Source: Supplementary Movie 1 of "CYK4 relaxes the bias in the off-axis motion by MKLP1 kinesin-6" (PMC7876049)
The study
The authors track in 3D, in vitro, small beads coated with multiple purified C. elegans MKLP1 (ZEN-4) motors on single microtubules made from pig brain tubulin. They compare dimeric MKLP1 (M2), the dimer bound to a CYK4 fragment (M2C2) and monomeric MKLP1 (M1).

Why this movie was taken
It is an example of the raw tracking data for M2, without CYK4. The microtubule is held between 2 µm-high glass walls, so a bead (0.22 µm) can reach its whole surface. A prism splits the light, so each frame shows two side-by-side images of the same object; the pair gives x, y and height (z). The first part (label "microtubule"; about 2 s of playback, real speed) shows the Alexa488-biotin-labelled microtubule; the second (about 5 s of playback, 6× speed) shows the M2-coated bead through a different filter set. Frames were recorded every 0.1 s; some file frames may be repeats. Image 6.7 µm high, 34 µm wide. No clock is printed.

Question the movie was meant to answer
How, if at all, does the position of an M2-coated bead change along and around a suspended microtubule?

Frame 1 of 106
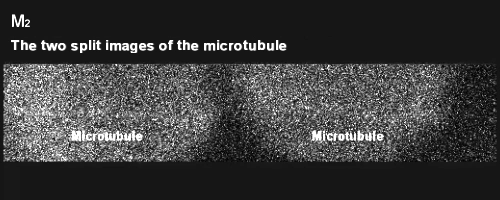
MKLP1 is a kinesin-6 motor that uses ATP to step along microtubules, generally toward the plus end. In cells it joins CYK4 to form centralspindlin, which gathers and bundles antiparallel microtubules at the central spindle and midbody during cytokinesis. Here the system is reduced to one microtubule and a bead carrying many MKLP1 dimers (M2) without CYK4, so any motion reflects the motor team itself.

The track is a hollow tube about 25 nm across, built of tubulin protofilaments. A motor that stays on one protofilament travels nearly straight, or follows the lattice's slight supertwist. A motor that sidesteps between protofilaments would carry the bead around the tube as well as along it. Suspending the microtubule between glass walls leaves its whole circumference open, and the paired images encode the bead's height, so both motions can be measured.

At this moment only the track is being viewed, through its Alexa488 label, and the bead's channel is not yet shown. The filament is only just brighter than the noise: it shows as a very faint, slightly slanted line near mid-height, easier to detect in one image than in the other. One frame can suggest where the track lies but says nothing yet about bending, polarity or motor activity.

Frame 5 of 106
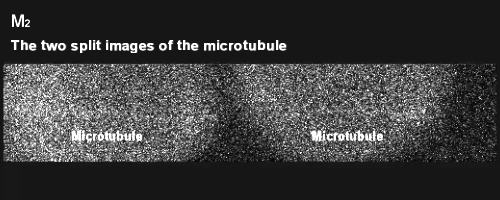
The microtubule is a faint but repeatable track. Over these few frames, which cover about half a second at most, its Alexa488 signal adds up along one slightly slanted line near mid-height, at matching positions in both images, as expected if one filament is seen twice. The line is close to the noise in any single frame, but it returns at the same place, while the surrounding speckle does not.

The microtubule is therefore roughly steady on this timescale. That fits its mechanics: microtubules are stiff, and one held at both walls should make only small thermal bends across the gap, too small to see here. Its steadiness matters because any sideways or vertical wobble of the track would add to the bead's apparent motion around it. The M2-coated bead is still not being imaged, so MKLP1 stepping cannot be judged yet.

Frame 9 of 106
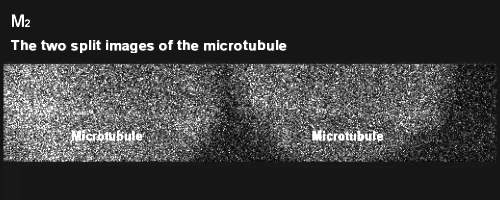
The microtubule keeps its position, so this interval gives no sign of bending, drift or loss. The faint line just above the labels recurs in both images, within about 0.1 µm of where it lay before. A shift of a few tenths of a micrometre should have been noticeable.

The weak signal fits the target: one tube of tubulin carries few Alexa488 dyes per micrometre, and each 0.1 s exposure collects little of their light. The biotin on the tubulin probably serves to anchor the filament to the walls, though the frames do not show the attachments. A failed anchor would probably let the filament swing or drift away, so its unchanged position fits attachments that are holding. MKLP1 activity remains untested until the bead is imaged.

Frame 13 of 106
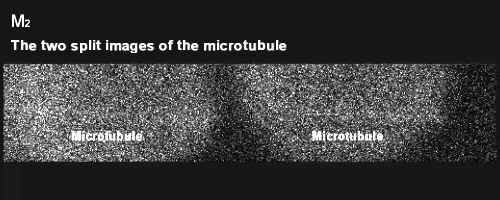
The microtubule did not visibly move over this interval. Its faint Alexa488 line persists from frame to frame in both images, with the same slight slant and at the same level to within about 0.1 µm. Smaller thermal bends would still be hidden by the noise.

This section therefore contributes something useful: it gives the direction and approximate place of the filament's axis. The axis matters because motion of MKLP1 around the tube only has meaning relative to it. A bead 0.22 µm wide on a 25 nm tube would have its centre roughly 0.12 µm from the axis, plus the reach of the motors, so circling would probably appear as sideways and height changes of a few tenths of a micrometre. No bead has been shown yet, so MKLP1 stepping is still untested.

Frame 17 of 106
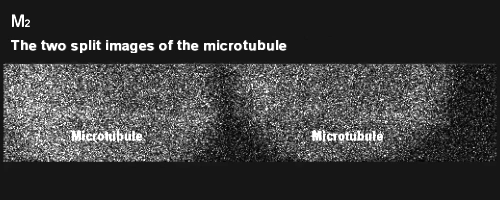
The microtubule stays in place, so these frames add no evidence of bending, drift or detachment. The speckle is redrawn in every frame, but the filament's faint slanted line holds its position through it in both images, and frame 14 shows it especially well.

Even this view of the track leaves one thing open. The two ends of a microtubule differ because its tubulin dimers all point the same way, but an Alexa488 label spread along the lattice would not reveal which end is plus. Polarity will probably have to be inferred from the direction the MKLP1 bead travels, assuming the plus-end-directed stepping known from other work. The handedness of any circling can still be defined relative to that travel. The bead is not yet being imaged, so neither direction nor sidestepping can be judged.

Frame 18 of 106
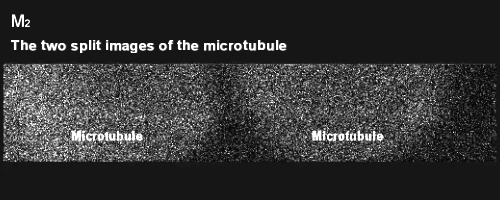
The microtubule did not visibly move in this single step of about a tenth of a second. Its faint line is still found at the same place in both images, although the whole field has dimmed by roughly a sixth. Because the dimming is not confined to the filament, it does not point to tubulin or dye being lost from the track.

One frame apart is still a meaningful interval for the motors this track is meant to carry. Kinesin-6 motors are slow in other assays, generally well below 1 µm per second, so a MKLP1 team would probably advance a bead by only a few 8 nm tubulin repeats, perhaps up to a few tens of nanometres, in 0.1 s. Travel along or around the filament should therefore show as a gradual drift over many frames, which probably explains why the bead section is sped up sixfold. The bead is not yet being imaged, so that expectation remains untested.

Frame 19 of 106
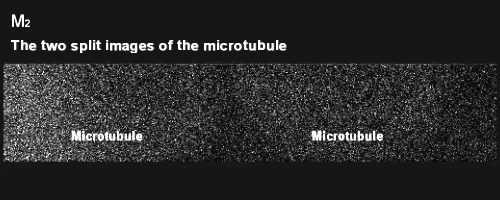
The microtubule is now barely detectable, but nothing shows that it has changed. Both images dim by about a third in this tenth of a second, and the dimming covers the whole field rather than the line, so it reflects illumination or display and not loss of tubulin or of Alexa488 from the filament. Only a weak trace remains near the filament's earlier position.

Filament loss is also unlikely on this timescale. In other in vitro work, bare microtubules that switch to shrinking lose tubulin from their ends at roughly 10–30 µm per minute, which is only a few hundredths of a micrometre in 0.1 s. Even a shrinking track would therefore look unchanged here, and this frame cannot show whether this one is stable. The M2-coated bead is still not being imaged, so MKLP1 movement remains untested.

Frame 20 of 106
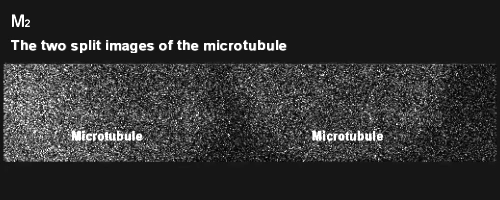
The microtubule again shows no visible movement over about a tenth of a second. The whole field recovers by about a quarter, which supports reading the previous dimming as flicker and not as loss of Alexa488 or tubulin from the track. A faint trace of the filament can be made out near its earlier position in one image, but not confidently in the other.

A weak trace in one frame reflects weak signal and is not evidence that the microtubule is coming apart. When the frames so far are added together, the filament emerges as a thin, straight, slightly slanted line in both images, because its light adds up at the same position while the noise does not. A track that swung by several tenths of a micrometre would have blurred instead, so the microtubule has probably stayed taut. MKLP1 movement remains untested because the bead is not yet being imaged.

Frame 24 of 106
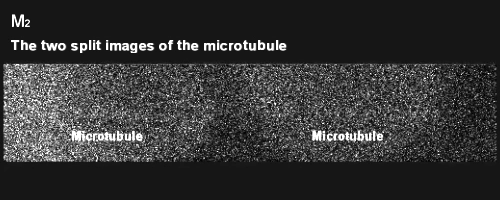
The microtubule has not visibly moved over these few tenths of a second. Its line is fainter than in the first frames and hard to see in any single one, but taken together these frames still place it at the same level in both images. The brightening toward one end of the field is broad background light, too diffuse to be a single 25 nm tube. The frames therefore weakly support the idea that the filament is held steadily.

The filament and the MKLP1 bead are viewed through different filter sets, in separate parts of the movie. Relating the bead's path to the microtubule therefore assumes that the filament keeps its position between the two recordings, which these frames cannot test. If the track shifted, the bead would shift with it without any MKLP1 stepping. A team switching protofilaments in a consistent direction should instead produce linked sideways and height changes as it advances. The bead has not yet been imaged, so neither pattern can be judged.

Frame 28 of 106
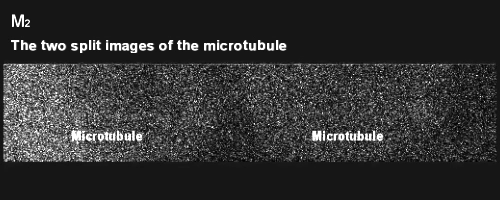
The microtubule shows no visible change over these few tenths of a second. Single frames hardly show it, but together they still hold its faint line near the same place in both images, with no sign of bending or drift beyond about 0.15 µm and no sign of loss.

The tube's own structure will matter once MKLP1 carries a bead along it. From other work, microtubules with 13 protofilaments have nearly straight protofilaments, while those with 12 or 14 have protofilaments that wind around the tube once every 3.4 or 6.8 µm or so [PMC9767927]. A team that never changed protofilament could therefore still circle slowly on a twisted lattice. A much shorter turn would point to sidestepping by the motors. This signal cannot reveal the protofilament number, so the length of any turn will be an important clue. The M2-coated bead is still not being imaged, so its motion remains untested.

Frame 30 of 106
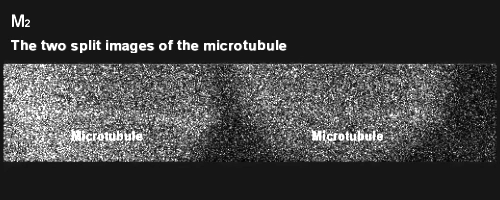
The microtubule itself has not visibly changed, although both images brighten over about two tenths of a second, mostly in the last step. The extra light fills two broad zones, one in each split image, and does not concentrate along a line. It is therefore not tubulin being added or Alexa488 collecting on the filament. A change in excitation or display scaling is more likely, since a shift in either would affect both images together.

The brighter field brings the filament's slanted mid-height line back, just above the labels in both images, at the same level as in the first frames and about as strong. The fainter trace in between was therefore not lasting bleaching or loss of the track. Across the roughly thirty frames so far, the microtubule has stayed straight and in place to within about 0.1–0.15 µm, as expected for a filament held at both walls. The M2-coated bead is not yet imaged, so MKLP1 movement remains untested.

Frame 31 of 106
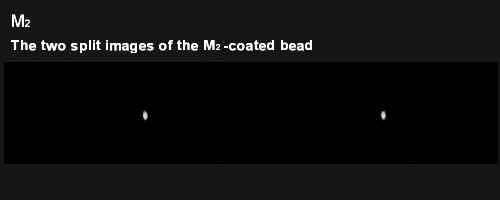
The M2-coated bead is now being viewed instead of the track, as one compact spot in each split image. The abrupt loss of the grainy background comes from the change of filter set and recording, so it does not mean the microtubule was lost. The bead carries many MKLP1 dimers without CYK4, and the two spots are the same bead, not two cargoes.

In both images the bead lies within about 0.15 µm of the line the microtubule occupied, close to the distance expected for a 0.22 µm bead riding on the tube's surface. That fits a bead sitting on the suspended filament, although the change of filter set could shift the images slightly and one frame cannot show binding or stepping. If the sixfold label is right, each file frame here spans roughly 0.4 s, long enough for a free bead this small to diffuse about a micrometre in water. A bead held by MKLP1 should stay near one line. Advance along the track should move both spots together, while height changes should alter their relative positions.

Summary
MKLP1 is a kinesin-6 motor that uses ATP to step along microtubules, and with CYK4 it helps bundle them during cytokinesis. Here a team of dimers without CYK4 coats a bead, and a single suspended microtubule leaves every protofilament accessible. Stepping along one protofilament would carry the bead forward, whereas sidestepping would also carry it around the tube.

From 0 to about 2 s of playback (frames 1–30), only the Alexa488-labelled track is viewed. It is close to the noise in single frames, but it recurs as a thin, slightly slanted line at the same level in both images, steady to within about 0.1–0.15 µm. The field dims at frames 18–19 and brightens again by frame 30 without lasting loss of the filament. From frame 31 the view is of the M2-coated bead, which starts on or beside that line. It then travels steadily one way along it for about 3.3 µm by frame 106, while swinging from side to side and in height as it circles the microtubule.

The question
The M2-coated bead corkscrews: it moves along the microtubule and around it at once. It advances between every pair of frames from 31 to 106, without reversal or detachment, parallel to the filament to within about a degree. Its sideways position swings by about ±0.16 µm, and the offset between the paired images, which reports height, swings a quarter cycle later. Together they trace a circle in one unchanging sense. From frame 31 to about frame 76 the bead makes about 3.4 turns in 2.0 µm, a pitch near 0.6 µm. Overall it makes about 4.8 turns in 3.3 µm.

That pitch is far shorter than lattice supertwist (about 3.4 or 6.8 µm for 12 or 14 protofilaments [PMC9767927]), and a wobbling track should not tie its rotation to forward travel. MKLP1 dimers therefore probably sidestep with a directional bias, roughly one protofilament per 45 nm if the tube has 13. Gold rods carried by ZEN-4 teams had a similar pitch (0.67 µm) and followed left-handed orbits toward the plus end [PMC9767927]. The handedness here cannot be read from the movie alone, because nothing shows which offset means up, and polarity is unmarked. Speed is uncertain: the sixfold label gives about 0.11 µm/s. But the steps alternate in size, suggesting unevenly sampled frames, and one recording per frame would give about 0.44 µm/s, nearer the 0.39 µm/s of those rods.

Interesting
First, circling almost stops between about frames 77 and 85 while the bead still advances about 0.35 µm, then resumes in the same sense. Forward travel and sidestepping may be separable, perhaps because a different set of motors is engaged or the lattice changes locally. Moderate confidence in the pause, low in the cause. See whether later beads pause at the same place on the same filament, and vary motor density.

Second, the orbit is about as wide as a 0.22 µm bead on a 25 nm tube requires, with a few tens of nanometres to spare. The motors may hold the bead on a short tether. Low to moderate confidence, because display thresholding and the filter change affect position. Repeat with beads of other sizes.

Third, both spots are longer across the track than along it (about 0.5 by 0.3 µm) throughout the run. Prism optics probably stretch both images, although unresolved wobble on flexible motors could add to it. Low confidence. Image a glass-fixed bead.

